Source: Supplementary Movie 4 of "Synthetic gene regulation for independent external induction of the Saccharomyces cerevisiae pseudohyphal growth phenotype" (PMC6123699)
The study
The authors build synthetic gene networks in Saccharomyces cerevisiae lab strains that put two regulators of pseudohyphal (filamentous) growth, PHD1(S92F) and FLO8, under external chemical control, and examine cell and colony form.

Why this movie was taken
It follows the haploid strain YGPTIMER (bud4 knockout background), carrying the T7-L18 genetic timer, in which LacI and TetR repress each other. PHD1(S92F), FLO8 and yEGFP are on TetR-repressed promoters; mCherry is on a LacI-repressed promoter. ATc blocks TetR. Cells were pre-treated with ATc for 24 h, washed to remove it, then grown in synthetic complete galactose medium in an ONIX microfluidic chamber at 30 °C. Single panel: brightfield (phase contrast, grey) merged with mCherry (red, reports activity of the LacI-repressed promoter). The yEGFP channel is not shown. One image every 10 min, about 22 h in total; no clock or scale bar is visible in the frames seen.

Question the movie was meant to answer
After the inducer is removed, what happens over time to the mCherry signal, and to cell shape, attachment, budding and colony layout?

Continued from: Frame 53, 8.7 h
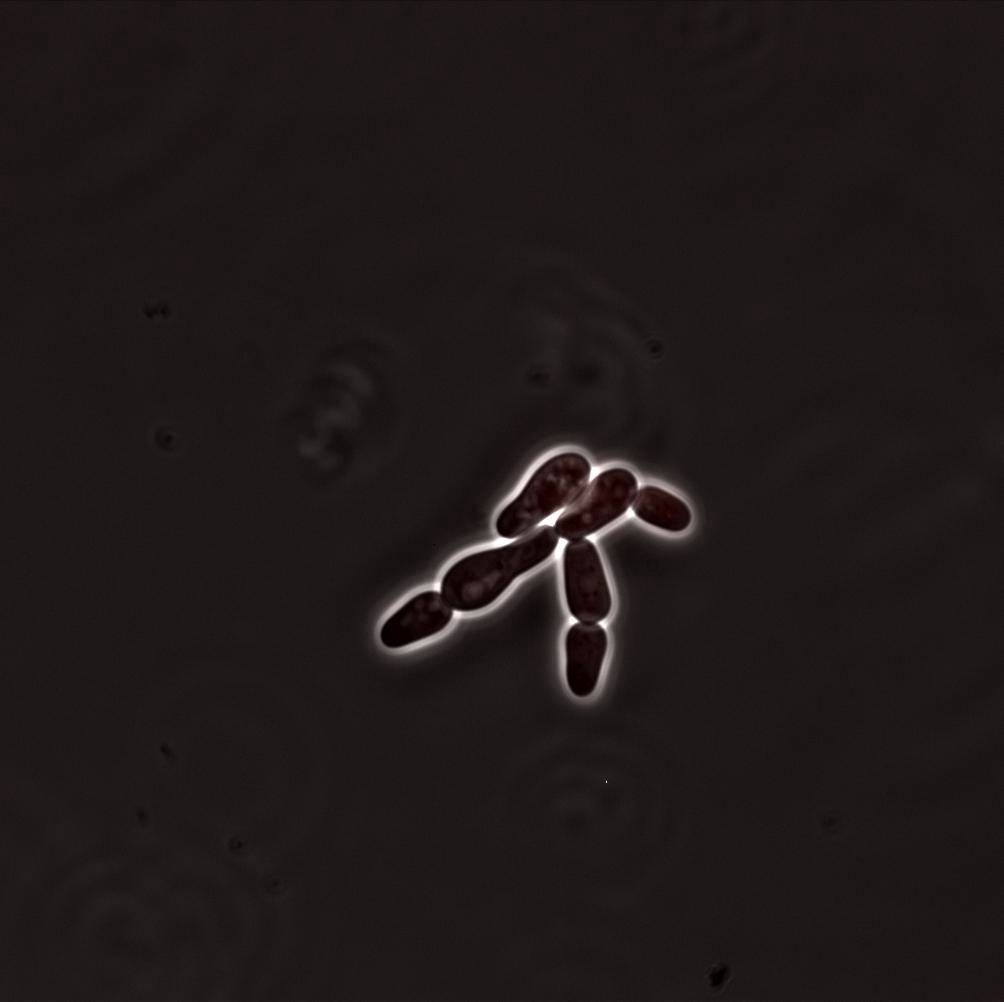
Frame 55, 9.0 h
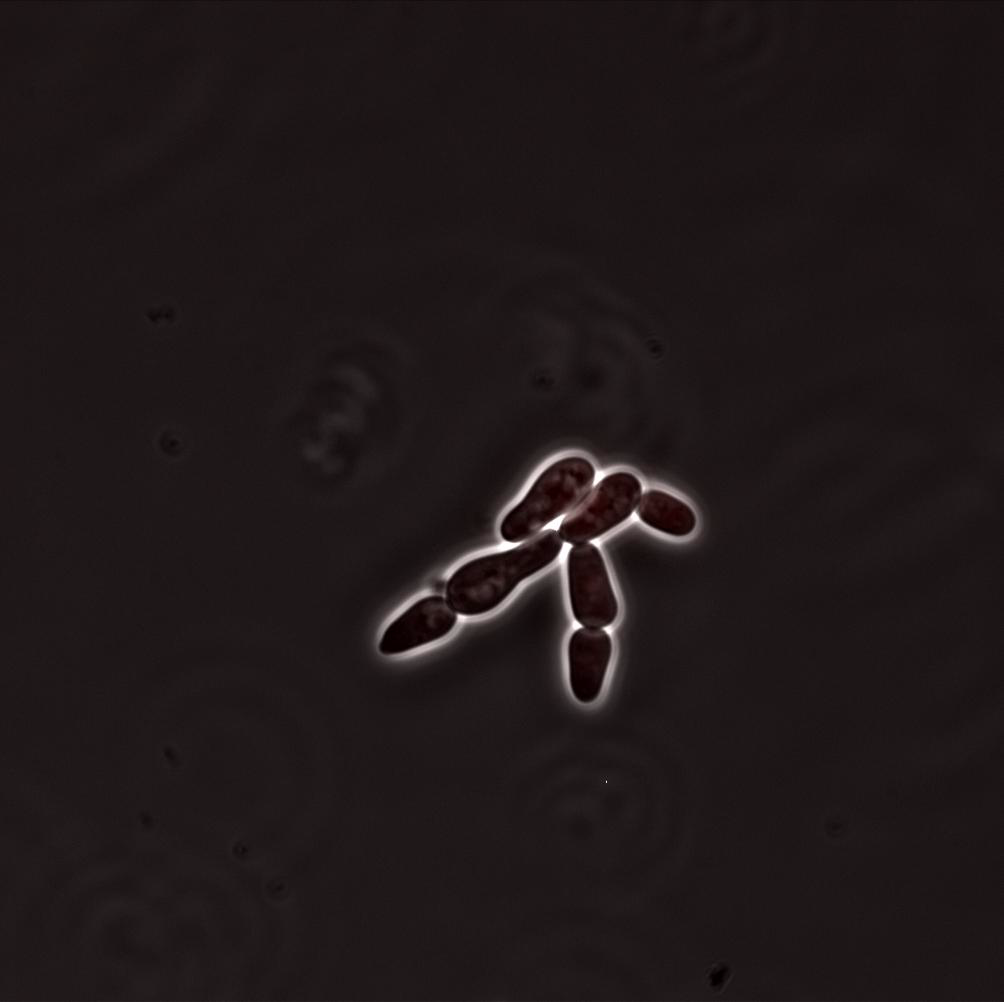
The lower rod appears to be starting its next cycle. A small bump, absent at 8.8 h, stands at the outer end of its club by 9.0 h, right beside the neck of its existing bud. If it is a new bud, the parent has probably completed nuclear division, so the attached cell is now a daughter, about 2.2 h after it emerged. Reusing the pole next to the last division site is allowed in bipolar budding and would branch the chain. One frame cannot exclude a lodged particle.

The attached daughter lengthens by a little under a tenth, and its free tip draws out to a point. After the near-pause at 8.7 h, this may be a bud of its own starting at the distal pole, so that parent and daughter restart together, or a last burst of tip growth; the point is too small to tell. In the parent, the single large pale body breaks into smaller ones, consistent with vacuole fission as a bud starts, though focus could contribute.

The first daughter and upper rod look only marginally brighter in mCherry, not enough to show LacI derepression.

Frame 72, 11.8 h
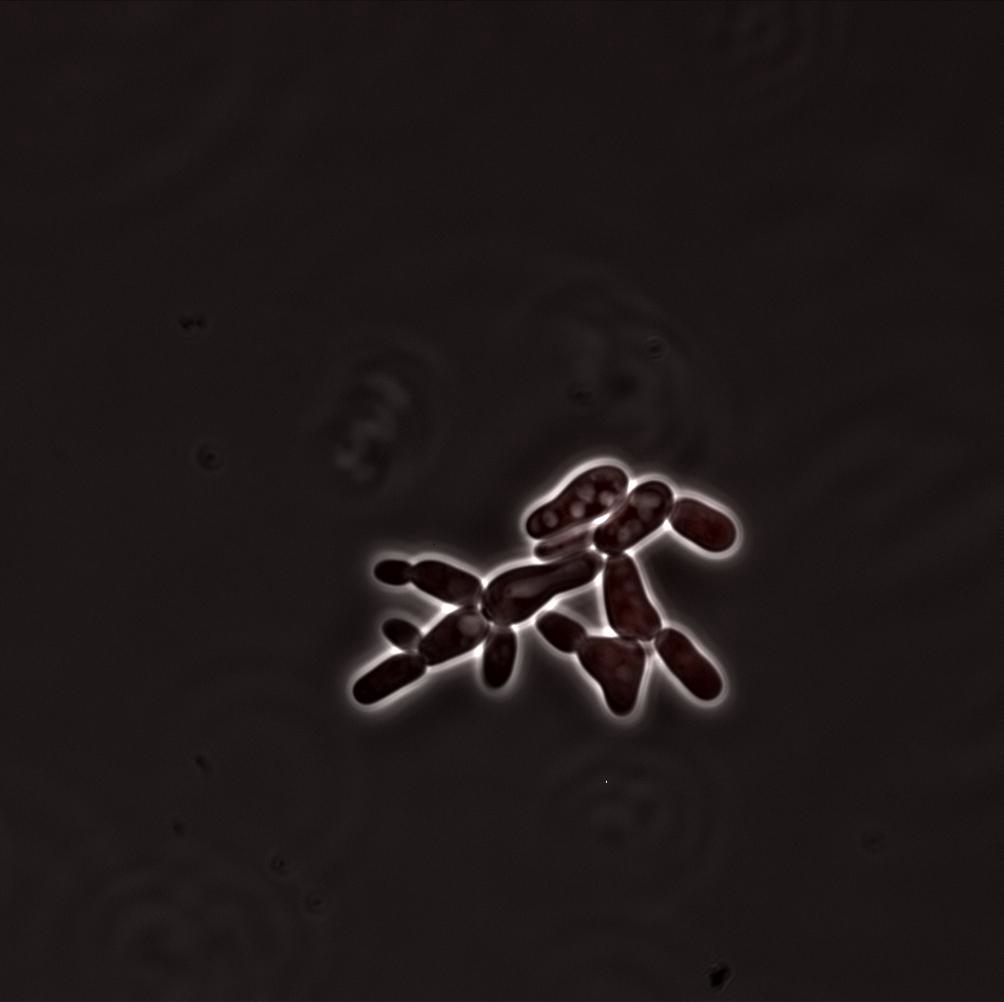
The lower rod's lineage now drives most of the expansion, turning the chain into a branched microcolony. The bump at 9.0 h was a bud: it grows into a second daughter, and another bud stands beside it, probably the rod's third, by about 11.1 h, giving cycles of 2.1–2.2 h. Its first daughter's pointed tip becomes a bud by 9.2 h, and this daughter buds again by 11.3 h, when the second daughter also buds. Mother and daughters therefore restart almost together, as in known filamentous growth, where long daughters need little extra G1 growth.

The mother's first daughter buds again by 10.0 h beside its existing neck. Its own daughter swells lopsidedly, then buds from that shoulder by 11.3 h. A thin new body under the upper rod is probably a bud of uncertain parentage.

The upper rod does not clearly bud as its probable vacuoles enlarge. New cells are still elongated and attached. mCherry remains low, and in the fast-growing lineage it is about half the level of the first daughter's, perhaps through dilution. The companion recording of these same cells shows yEGFP already several-fold down with no net gain, so the TetR-repressed promoters have probably been off for hours although LacI still holds the mCherry promoter and the growth form persists.

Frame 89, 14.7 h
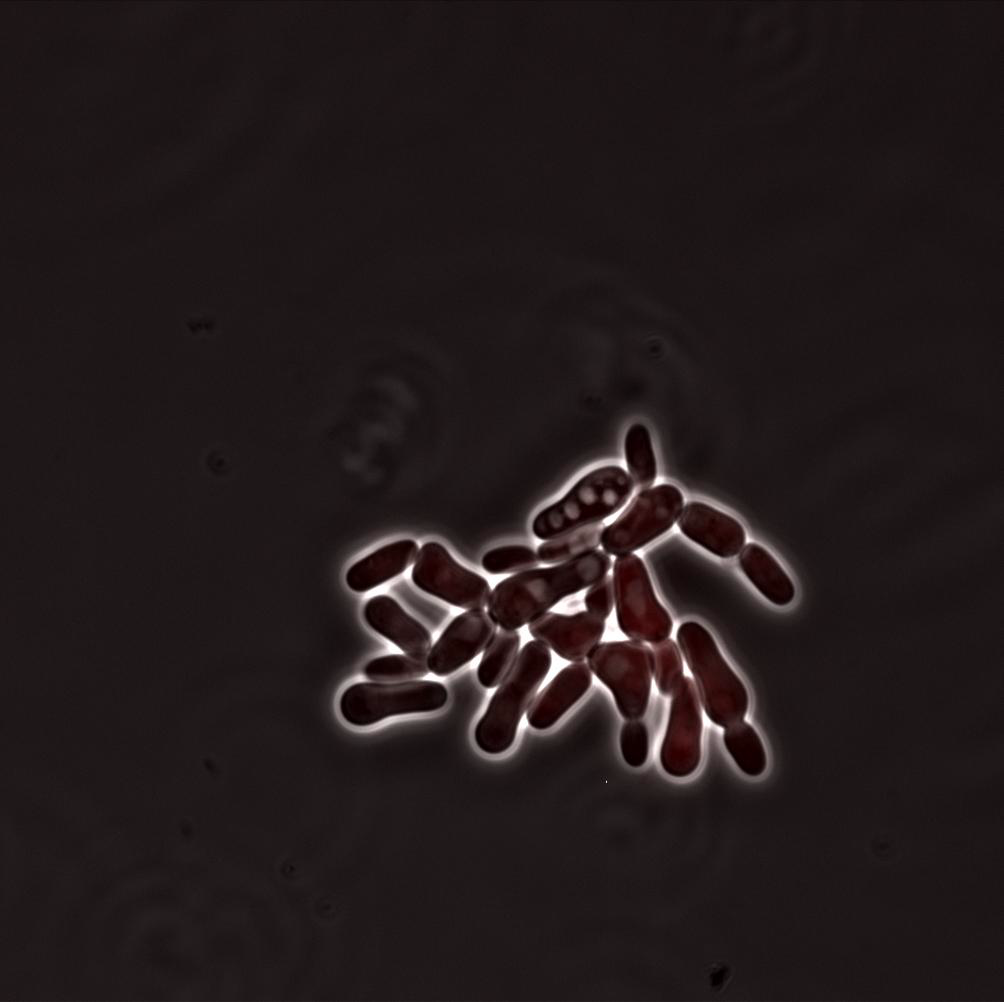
The mCherry half of the switch now begins to turn on. Signal in the mother's first daughter and her descendants leaves its plateau at about 12.5–13 h and rises by roughly 60% by 14.7 h, the first sustained gain so far. The lower rod's lineage starts from about half that level and also roughly doubles, mostly after 13.8 h. The second daughter's branch barely rises until about 14.5 h, and the upper rod stays dim. This fits LacI falling enough to derepress its promoter, with related cells crossing threshold together. In the companion recording of these cells yEGFP has been falling since the start, so LacI and the filamentous regulators were probably no longer being replaced long before mCherry responded.

Budding continues in most branches. The second daughter finally buds at her distal tip by 12.3 h, and another bud appears between the mother and upper rod by 13.7 h, parentage unclear. New cells are still long, but several swell at their outer ends into clubs, suggesting growth less focused at the tip or delayed budding.

Attachment may be loosening. Between 13.7 and 14.0 h two of the lower rod's descendants swing aside and their inner ends seem to leave the parental necks, while new buds grow there. They may have completed septum release, pushed by those buds, yet they stay within the cluster. Elongation has not clearly reverted, as expected if shape lags behind the switch.

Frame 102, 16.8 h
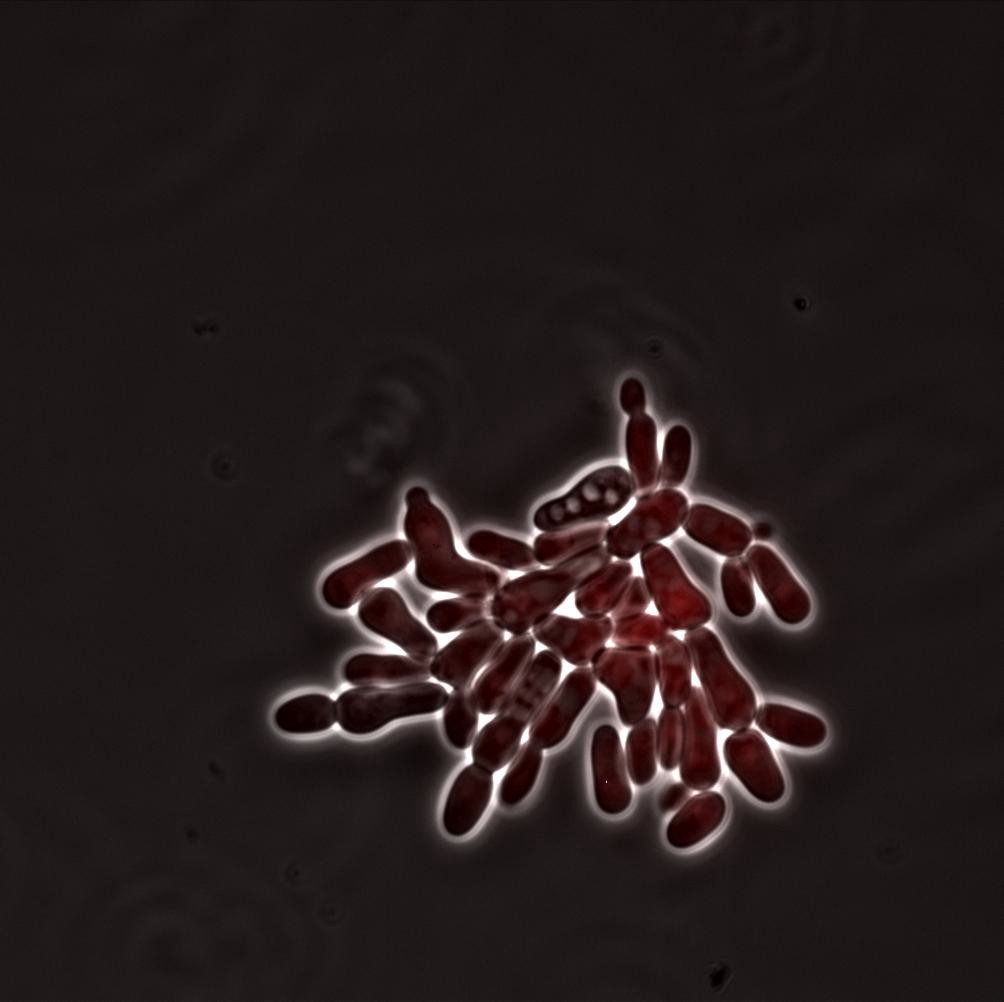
The switch is now tipping across nearly the whole microcolony. mCherry keeps rising where it began, in the mother's first daughter and her descendants, and climbs by about half in the lower rod's lineage. The late starter catches up: the second daughter's branch roughly doubles and reaches the first daughter's level by 16.8 h. Since mCherry is stable and growth dilutes it, this rise means synthesis has increased, as expected if LacI is falling and TetR is taking over. Packing may add brightness at the centre, but outer cells brighten too. The vacuole-filled, non-budding upper rod stays dim, which fits LacI loss by growth dilution, though it may simply be unhealthy.

Growth is brisk: cells plus buds rise from about 26 to the mid-40s, with buds emerging at free poles and beside existing necks. One bright rod buds at about 15.1 h and, beside that bud, a new one appears by 16.7 h, quicker than the earlier 2.2 h cycles if both are its own. Its first bud becomes a short oval, and several other new cells look stubby, perhaps an early weakening of Phd1/Flo8-driven elongation, but many are unfinished and older rods persist. Another daughter swings away from its parent's neck as a replacement bud grows there, supporting looser attachment.

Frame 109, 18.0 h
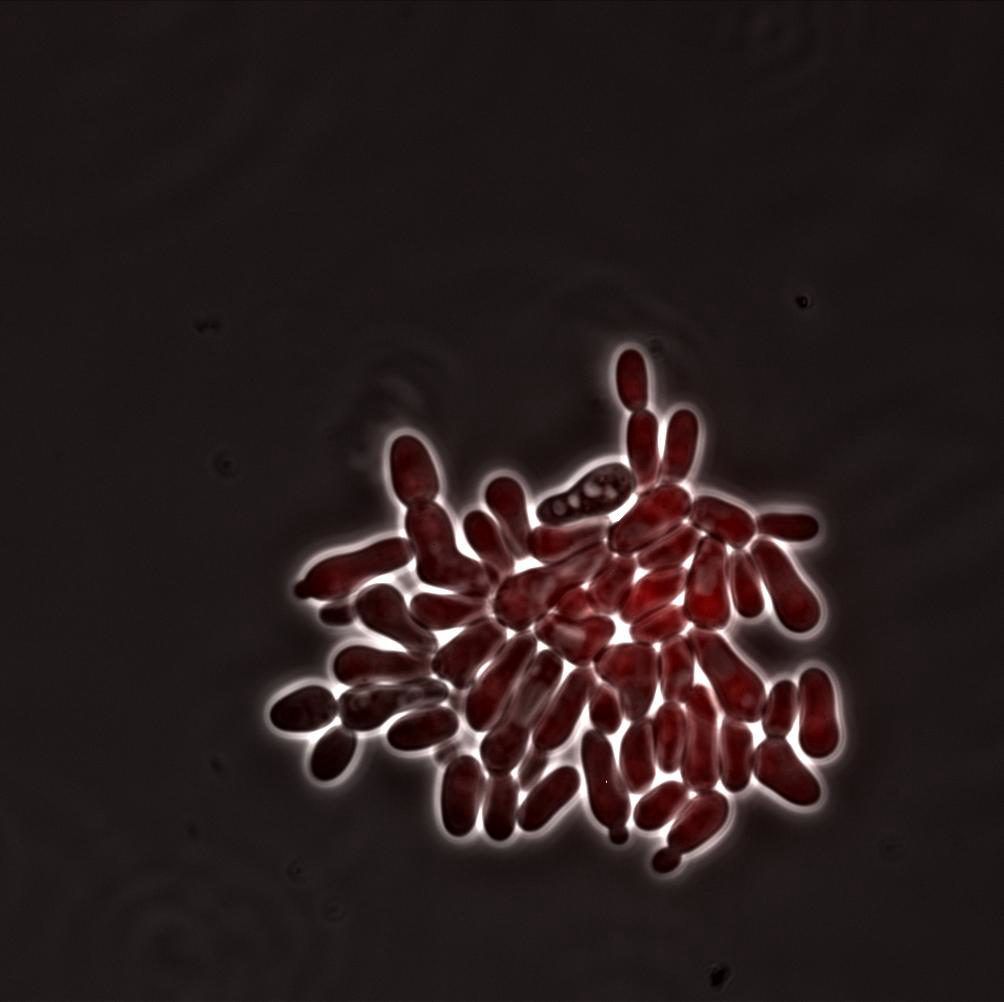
The switch keeps moving toward the TetR-dominant state, but unevenly. mCherry rises further across most cells, strongest in the descendants of the mother's first daughter, and outer cells also brighten, so crowding alone cannot explain it. A rod at the far edge of the lower lineage and its neighbour stay dim even though a bud emerges at their junction by 17.3 h. That weakens my idea that growth dilution alone sets which cells flip; inherited LacI or noise in the timer probably matters too. The upper rod remains dim, unbudded and filled with probable vacuoles.

The colony grows from just over 40 cells and buds to about 55. Daughters swing off their axes in several branches, one within about 20 minutes as a replacement bud fills its neck. Polar budding against a released or flexible septum thus turns chains into a fan, and no cell leaves it. New cells include short ovals and a slender bud, so elongation is weakening at most in some cells.

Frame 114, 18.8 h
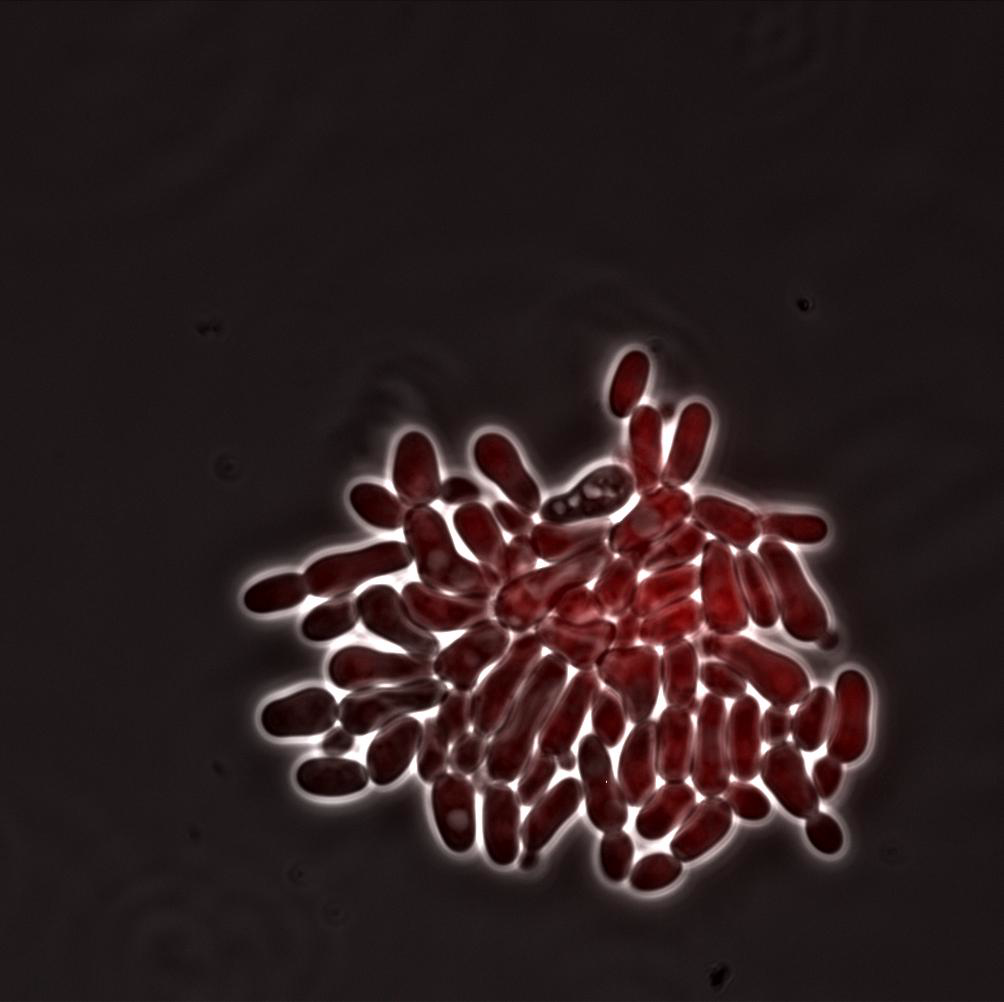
The microcolony is in a strong round of budding, and the newest buds suggest that elongation is weakening. Buds that were mere bumps on outer cells at 18.0 h fill out within 50 minutes into short ovals, roughly one and a half times as long as wide. Less tip-focused growth as Phd1 and Flo8 fade would explain this, but these buds may still lengthen, and the old rods keep their walls and shape.

At one neck in the upper branch, two buds appear on opposite sides by 18.5 h, probably one from each partner, so parent and daughter again restart nearly together. Cells and buds now number about 70. A club near the upper rod is pushed outward within 10 minutes as cells crowd its base, and a dim-lineage daughter pivots beside a new bud. Both fit necks that have been freed or can flex, yet nothing leaves the colony.

mCherry rises modestly, clearest in the upper outer branch. The far dim lineage still lags, and the upper rod remains dim and unbudded.

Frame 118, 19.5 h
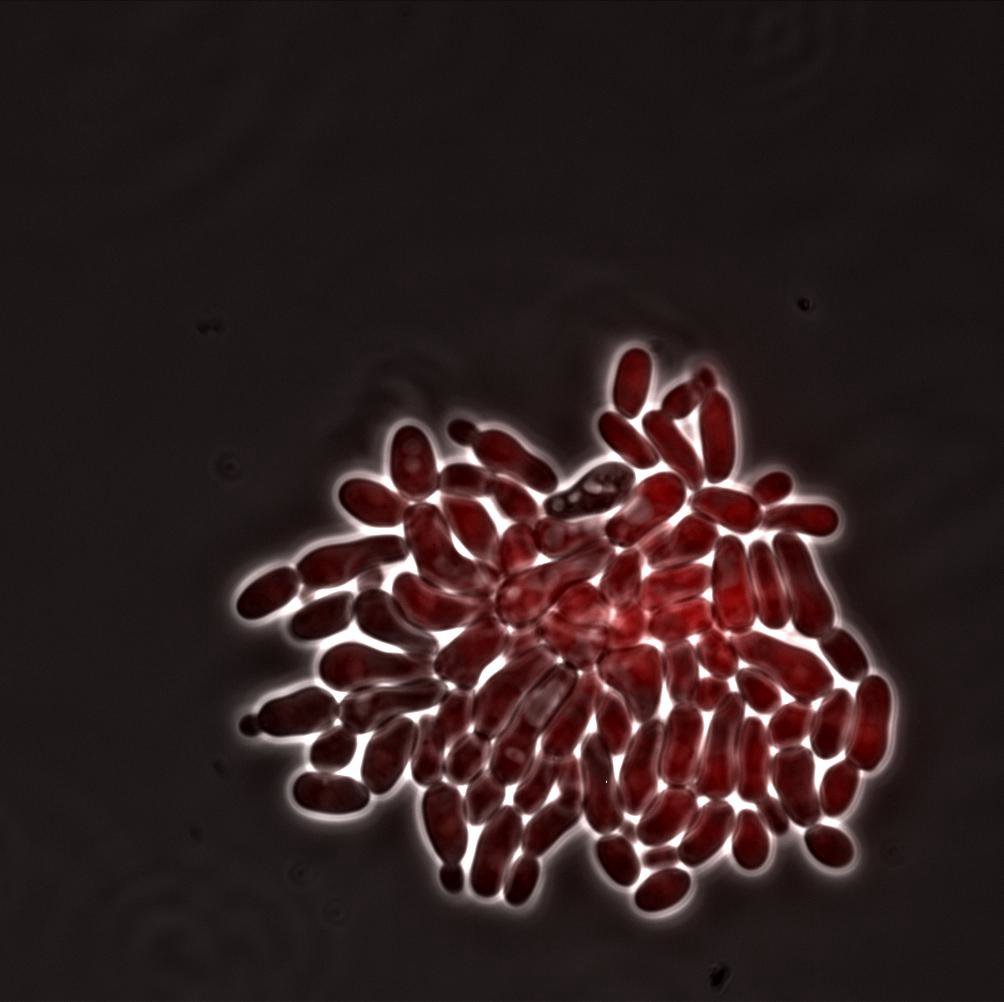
The colony is completing one round of budding and starting the next, with cells and buds rising from about 70 to roughly 85. The short ovals I flagged at 18.8 h do not go on to become rods. One at the lower outer edge mainly fills out and pivots crosswise at its parent's tip, while another is displaced from its neck as a replacement bud grows there. That strengthens the case for less tip-focused growth, as expected if Phd1 and Flo8 are fading, though their levels are not seen and older rods persist.

The club near the upper rod buds from its free pole by 19.2 h, and a dim-lineage cell does so by 19.3 h, so polar budding continues whatever the mCherry level.

The upper branch fans out abruptly between 19.3 and 19.5 h, exposing an already elongated cell. Crowding probably released cells that overlapped in depth, consistent with flexible or freed necks, yet the cells stay clustered.

mCherry keeps rising by about a tenth despite this growth, so its synthesis still outpaces dilution. Dim cells gain too but still lag, and the upper rod remains dim and unbudded.

